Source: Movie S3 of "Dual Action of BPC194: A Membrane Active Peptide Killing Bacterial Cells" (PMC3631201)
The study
The authors examine how the cyclic peptide BPC194 acts on bacterial cells and on model membranes, using light microscopy, electron microscopy, fluorescence assays and simulations. BPC193 is its linear counterpart, with the same amino acid sequence and the same overall charge (+6).

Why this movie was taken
It is one of a set of three, comparing cells without peptide, with BPC194 and with BPC193. This one shows Escherichia coli K-12 strain MC1061 with 12.5 µM BPC193. Cells in LB medium were mixed with peptide solution, placed on a thin layer of 1.5% agarose in LB and covered with a coverslip. Imaging is by differential interference contrast (DIC) transmitted light with a 63× objective; there is no fluorescent marker, and grey shading reflects optical contrast. Single panel, 13 frames; the printed clock runs from 60 to 224 min, on average about 14 min per frame. Scale bar 10 µm.

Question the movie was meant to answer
How do the number, arrangement and shape of the cells behave over time in the presence of the linear peptide?

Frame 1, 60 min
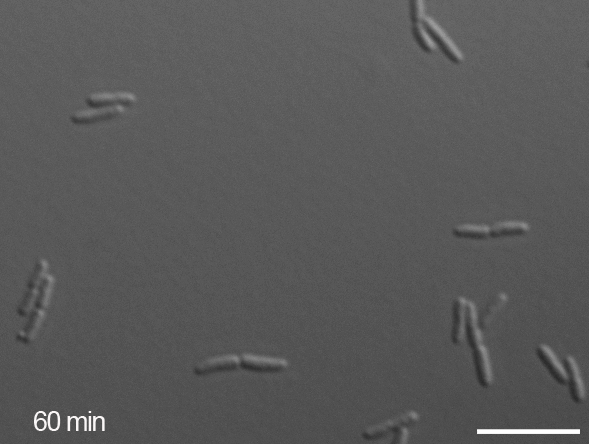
These are *E. coli* K-12 rods, each enclosed by an outer membrane rich in negatively charged lipopolysaccharide, a thin peptidoglycan wall that sets the rod shape, and an inner membrane that holds the ion gradients and houses wall synthesis. In rich medium such cells normally insert new wall along their sides, elongate, and divide at midcell, so each founder on agarose becomes a microcolony. BPC193 carries the same +6 charge and sequence as BPC194 and should be drawn to the same anionic surfaces; the test is whether charge and composition alone, without the ring, are enough to stop growth or breach the membrane.

An hour in, the roughly twenty cells look intact: smooth, nearly straight rods about 3.5–5 µm long, whose strong DIC relief indicates a dense cytoplasm. Several sit end to end with a sharp constriction between them, or side by side in twos to fours, as sisters from recent divisions would; whether those divisions came after peptide addition cannot be told from one frame. A few cells are paler. One rod beside the lower-right group shows little but a bright pole, and cells in the far-left and bottom groups look uneven with knobbed poles. These cells share roughly one slant, along which DIC gives little relief, so lost cytoplasm is the less likely reading, though damage is not excluded. Growth in the coming frames will decide.

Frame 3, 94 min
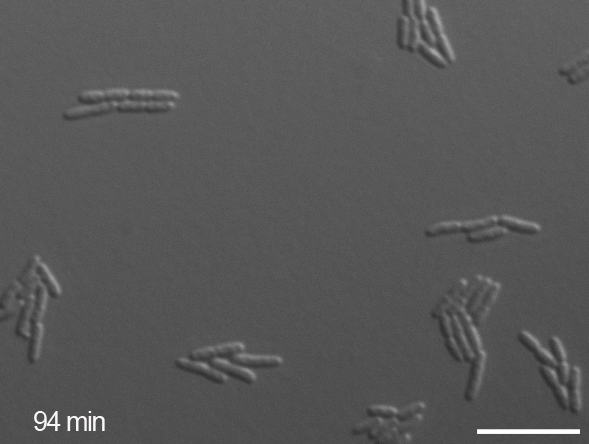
Growth settles the first question: the cells are elongating and dividing in BPC193. The upper-left pair had become four cells by 68 min and forms two rows of about seven or eight by 94 min. Its upper row roughly doubled in length, from about 5 to 10 µm, while the lower-middle and right-hand pairs each became four. Mass is therefore doubling in about 30–35 min, which requires an inner membrane able to sustain energy supply, wall insertion and septation. The linear peptide may still bind the anionic surface, but it does not visibly breach it here.

Daughters stay rod-shaped, without bulges or long filaments. As they lengthen against one another and the agarose, they buckle at the new poles and slide side by side, as in the lower-middle group.

The pale cells were alive. The faint rod beside the lower-right group showed more relief by 68 min, after it had turned slightly, and several rods now lie there, still pale along the same slant and marked mainly by bright poles. The knobbed far-left group has also multiplied. Pallor here therefore probably follows cell orientation, not lost contents.

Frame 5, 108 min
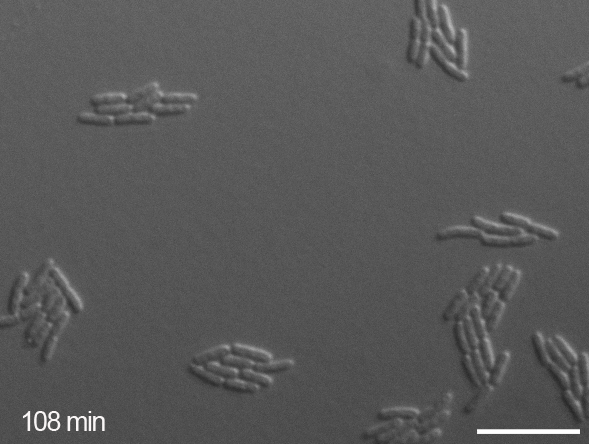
The cells keep passing through full division cycles, and the new daughters are turning end-to-end chains into packed sheets. In the lower-middle colony, four or so long, late-cycle rods have split into about eight or nine within 14 min. The right-hand four lag: they have mainly elongated, from roughly 3.5–4 to 4.5–6 µm, and the rightmost is now constricting. Colonies are therefore out of step, as expected for independent cell cycles rather than a shared block at septation.

The upper-left colony has folded from two rows into about three with little gain in length, and one cell lies obliquely across its middle. Probably, turgor-driven elongation compresses each chain until the freshly cleaved poles, the weakest links, slip sideways. The tail rod of the lower-right colony divided by 103 min; one daughter then swung up alongside its relatives. Its sister has become pale, but it lies along the slant shared by the other faint rods, so DIC's directional contrast explains this better than lysis.

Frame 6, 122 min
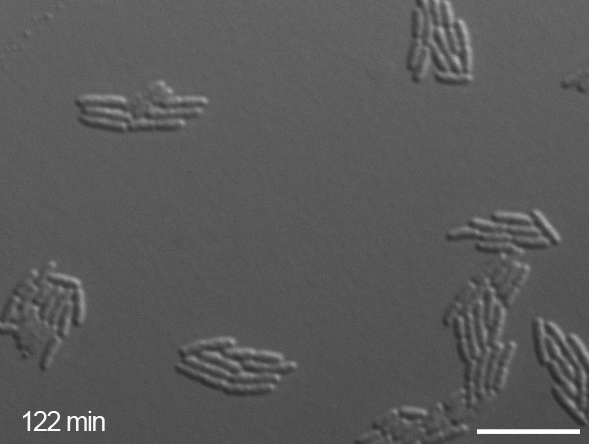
The colonies have swapped phases, so their cells are cycling normally but out of step. The laggard right-hand four have divided into about eight, one daughter pivoting across the end of the pack, while the lower-middle cells mainly lengthen after their earlier round. In the upper-left colony, rods on the left flank grow from about 3.4 to 4.8 µm in 14 min; that fits a doubling time near 30 min, so BPC193 is not visibly slowing growth, and wall insertion still keeps the cells straight and rod-shaped.

Expansion has also brought the lower-right colony against the right-hand colony above it and nearly to the one below.

Directional contrast continues to explain the pale cells: faint rods mostly share one slant, while those lying across it stay crisp. The lumpy, indistinct centre of the upper-left colony and the patch at far left may be rods along that slant, or overlapping or tilted cells; lysis is not excluded there.

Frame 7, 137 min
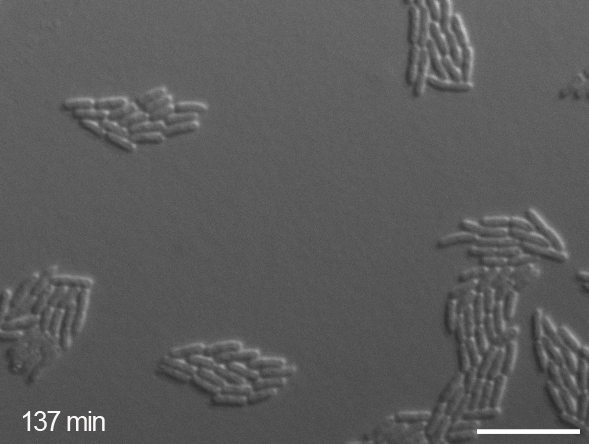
The cells have completed another round of division, nearly synchronous in some colonies. In the upper-left colony, rods of about 4.8 µm have become roughly fifteen of about 3 µm, and the lower-middle colony has gone from about nine or ten long rods to nearly twice as many short ones. The right-hand colony is mixed: inner and upper rods have divided into daughters of about 2.8 µm, while its outermost oblique rod has grown from about 3.6–4 to 5.2 µm and is bending at midcell, probably where a septum is forming. Sisters there are thus losing step, as small differences between cell cycles add up. Cells still elongate and divide, as an intact, energised inner membrane would allow.

The upper-left centre I could not clear of lysis now resolves into whole rods, so those cells were alive, probably overlapping, tilted or lying along the faint slant. Granular patches remain in the lower part of the far-left colony and where the lower-right colony abuts the right-hand one. At that junction, crowding may be tipping cells out of the plane, but lysis is not excluded. Further down, the lower-right cells have merged with the bottom colony.

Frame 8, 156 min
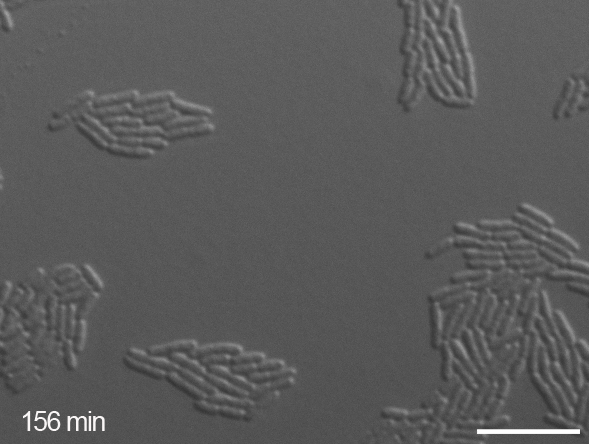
The cells keep elongating and dividing, with colonies still out of step. In the upper-left and lower-middle colonies, many daughters of about 3 µm have lengthened to roughly 4–4.5 µm in 19 min. The agarose each colony covers rises only about 1.25-fold, however, a doubling time near an hour against 33–40 min before. Tighter packing may hide some growth, so this could be a real slowing or an uneven clock; one interval cannot tell. In the right-hand colony, the bent outer rod and many of its neighbours have divided, leaving rods near 3.3 µm, so that bend did mark a coming division. Wall insertion and septation therefore both continue after more than two and a half hours.

Expansion has now pressed the lower-right colony against the one beside it, so rods there pivot and wedge into differently oriented domains.

The directional-contrast reading gains support: rods at the left tips of the upper-left and right-hand colonies dimmed as they swung into the faint slant. The granular far-left patch now shows rows of faint rods, so my lysis worry there was probably wrong. Blurred patches persist at the lower-right junctions, perhaps tilted or overlapping cells under compression; lysis is not excluded.

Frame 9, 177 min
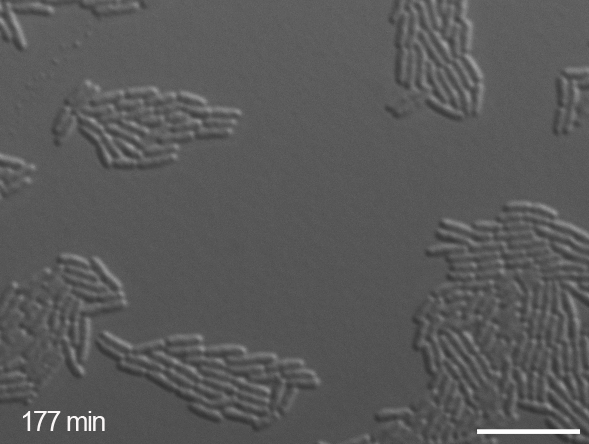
The cells are still growing and dividing at almost three hours, so a delayed toxic effect of BPC193 is not evident. In the upper-left and lower-middle colonies, many rods of about 4.5 µm have given way to more numerous rods near 3–4 µm, so septation has followed elongation again. The upper-left colony covers about 1.4 times more agarose after 21 min, a doubling time near 42 min and no further slowing. The lower-middle chain has lengthened from about 17 to 22 µm and nearly reaches the far-left colony, while neighbours grow in from the left and top edges of the field.

Growth is now also filling space: cells have closed most of the open wedge inside the lower-right mass with rows of parallel rods, and the two arms of the top colony have packed together. Its left-hand tip cells have swung outward, probably because growing neighbours pushed on poorly anchored ends.

The pale rod at the right-hand colony's left tip has turned nearly level and become crisp, further support for directional contrast. The lower-right junction remains beaded and indistinct, perhaps faint-slanted rods marked mainly by their poles, or cells squeezed out of plane; local lysis is not excluded.

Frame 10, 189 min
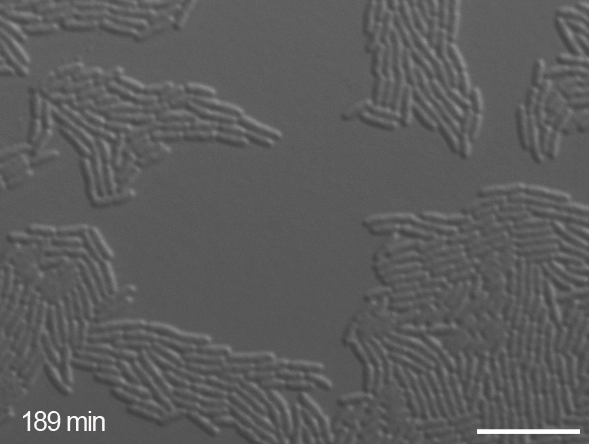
The cells are still expanding fast and are now running out of free agarose. The upper-left colony has spread from about 18 to 24 µm across, and the lower-middle colony now abuts the far-left one and almost bridges to the lower-right mass. The upper-left colony covers about 1.8 times more agarose in 12 printed minutes, which would mean doubling in about 15 min, faster than the roughly 20 min known for warm *E. coli* in LB. From 137 to 189 min, though, the same colony triples, a doubling time of about 32 min that matches the earlier rate. The slow spell and this burst therefore probably reflect uneven printed times, although a brief change in temperature is possible. Either way, cells in BPC193 show no lasting slowdown.

Growth pressure keeps turning rods: the upper-left colony pushes out a leg of parallel cells, and two crisp rods now lie across the end of the top colony, where a faint cluster sat before. Those pale cells were therefore probably intact. Another colony has spread in along the top edge. Around the lower-right junction more faint rods resolve, weakening my lysis concern, but small indistinct patches persist there and inside the far-left colony.

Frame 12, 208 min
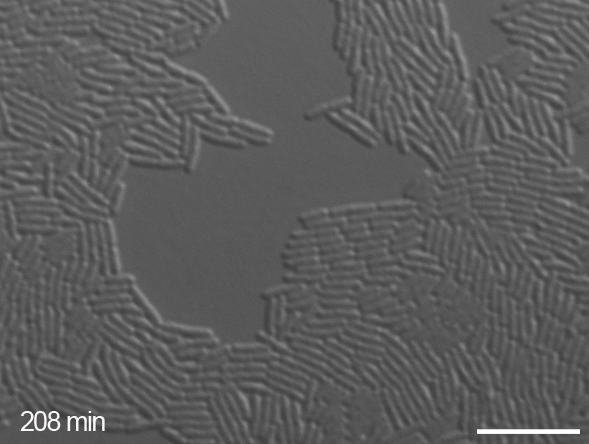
The cells are merging their separate colonies into one nearly continuous sheet. Already by 199 min the lower-middle colony has fused with the lower-right mass, the upper-left colony's leg has joined the far-left colony, and the tips of the top colony and the far-right group have both reached the right-hand colony. By 208 min the top and far-right cells have also closed the gap between them. Occupied agarose rises from roughly half to three-quarters, with no clear sign of crowding or BPC193 slowing growth. Area is only a rough measure because cells also cross the field edge, but it suggests doubling in a little under 40 min.

Growing cells now push collectively into the remaining gap: the lower-right mass advances about 9 µm. Many rods lining the gap lie along its edge, as in other *E. coli* colonies on agarose, where growth-driven flow turns boundary cells tangential (PMC6180060). The faint rod at the top colony's end lengthens from about 3.5 to 5 µm, so it is alive. A broader indistinct patch inside the lower-right mass could be faint-slanted, tilted or overlapping cells; local lysis remains unresolved.

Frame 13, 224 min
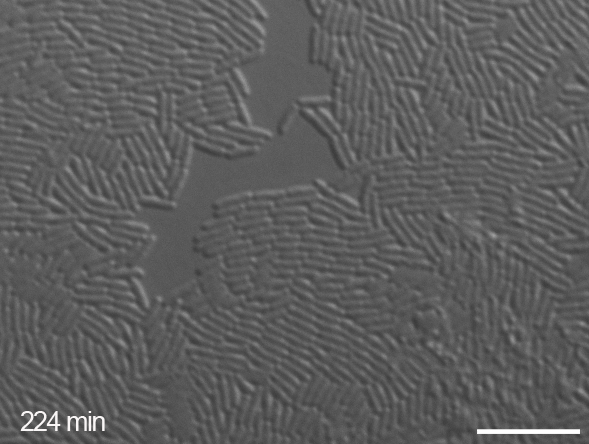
The cells go on growing and dividing to the end of the movie, and the remaining open agarose shrinks to a narrow channel, well under a tenth of the field. The lower-right mass advances about 9 µm through further rows of short, parallel rods. The faint rod at the top colony's end, about 5 µm long before, has probably divided into two rods near 3 µm, joined at a kink. One is crisp and one faint, so directional contrast, not cell loss, explains the pallor.

Inside the lower-right mass, a broad area has turned lumpy. It takes in part of the indistinct patch but spreads well beyond it, into cells that stood as clear parallel rods 16 min earlier, while rods around it stay sharp. Crowded cells there are probably buckling out of the plane into a second layer; other *E. coli* microcolonies do so, often where expanding colonies collide (PMC4208374). Lysis seems less likely but is not excluded. Area now underestimates growth.

Over 164 minutes, 12.5 µM BPC193 causes no visible arrest, filamentation or widespread lysis. Charge and sequence alone are therefore not enough at this dose; whether the ring matters depends on the BPC194 movie.

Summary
*E. coli* grows by inserting new wall along the rod, driven by turgor, and divides at midcell; both need an energised, intact inner membrane. In BPC193 the cells kept this cycle running throughout. At 60 min they were isolated rods, pairs and small groups. By 108 min the upper-left and lower-middle pairs had become sheets of about nine to eleven cells, while the right-hand pair had become four longer rods. Rods cycled between about 3 and 5 µm, and colonies doubled in about 32–37 min on average from 60 to 189 min. An apparent slow spell from 137 to 177 min and a burst to 189 min cancel out, so the printed times are probably uneven. Growing daughters buckled at their new poles, slid alongside each other and packed into parallel rows. Colonies in the lower right began to meet by 122–137 min, merged widely between 189 and 208 min, and left only a narrow channel of open agarose at 224 min. Most early suspicions of damage faded: pale rods lay along one slant where DIC gives little relief, and they turned crisp, lengthened or divided. A lumpy region in the lower right stayed unresolved, probably from overlapping layers.

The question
The movie answers this clearly for cell behaviour: number rises from about twenty to a nearly confluent sheet (60, 108, 156, 189 and 224 min), arrangement changes from scattered pairs to packed, locally aligned domains, and shape stays that of a normal dividing rod, without filaments, bulges or widespread lysis. The companion movies sharpen this. Without peptide, colonies also double in about 32–39 min at first and rather more slowly later, so BPC193 causes no evident slowing. With BPC194, cells neither multiply nor rearrange from 60 to 252 min. Same charge and sequence, opposite outcome: the ring, or the shape it imposes, matters at 12.5 µM. Each condition is one field, so small effects could be missed. The frames cannot show whether BPC193 binds the cells, or stays free rather than being sequestered by agarose or diluted among progeny. The first hour is unseen.

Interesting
1. Colonies divide out of step, yet early on cells within each divide nearly together. At 108 min the right-hand colony has fewer but longer cells; its total length has risen about threefold, close to the others. The lag may therefore reflect smaller founders or cycle phase rather than peptide stress. By 137 min its cells are losing step too. Moderately sure; track lineages with and without peptide.

2. Growing cells form aligned domains that meet at sharp angles, clear at 189 and 224 min. Untreated *E. coli* sheets do this as well, as growth pressure breaks up their alignment (PMC6180060), so the peptide is not needed to explain it. The pattern is certain, the mechanism here less so; vary agarose stiffness and compare with mechanical simulations.

3. The crowded lower-right area, where several colonies collided, turns lumpy by 224 min. Cells may be buckling into a second layer, as elsewhere at colony contacts (PMC4208374), though local lysis or focus loss could look similar. Moderately sure; take z-stacks with a membrane dye and propidium iodide, which enters cells with breached membranes.

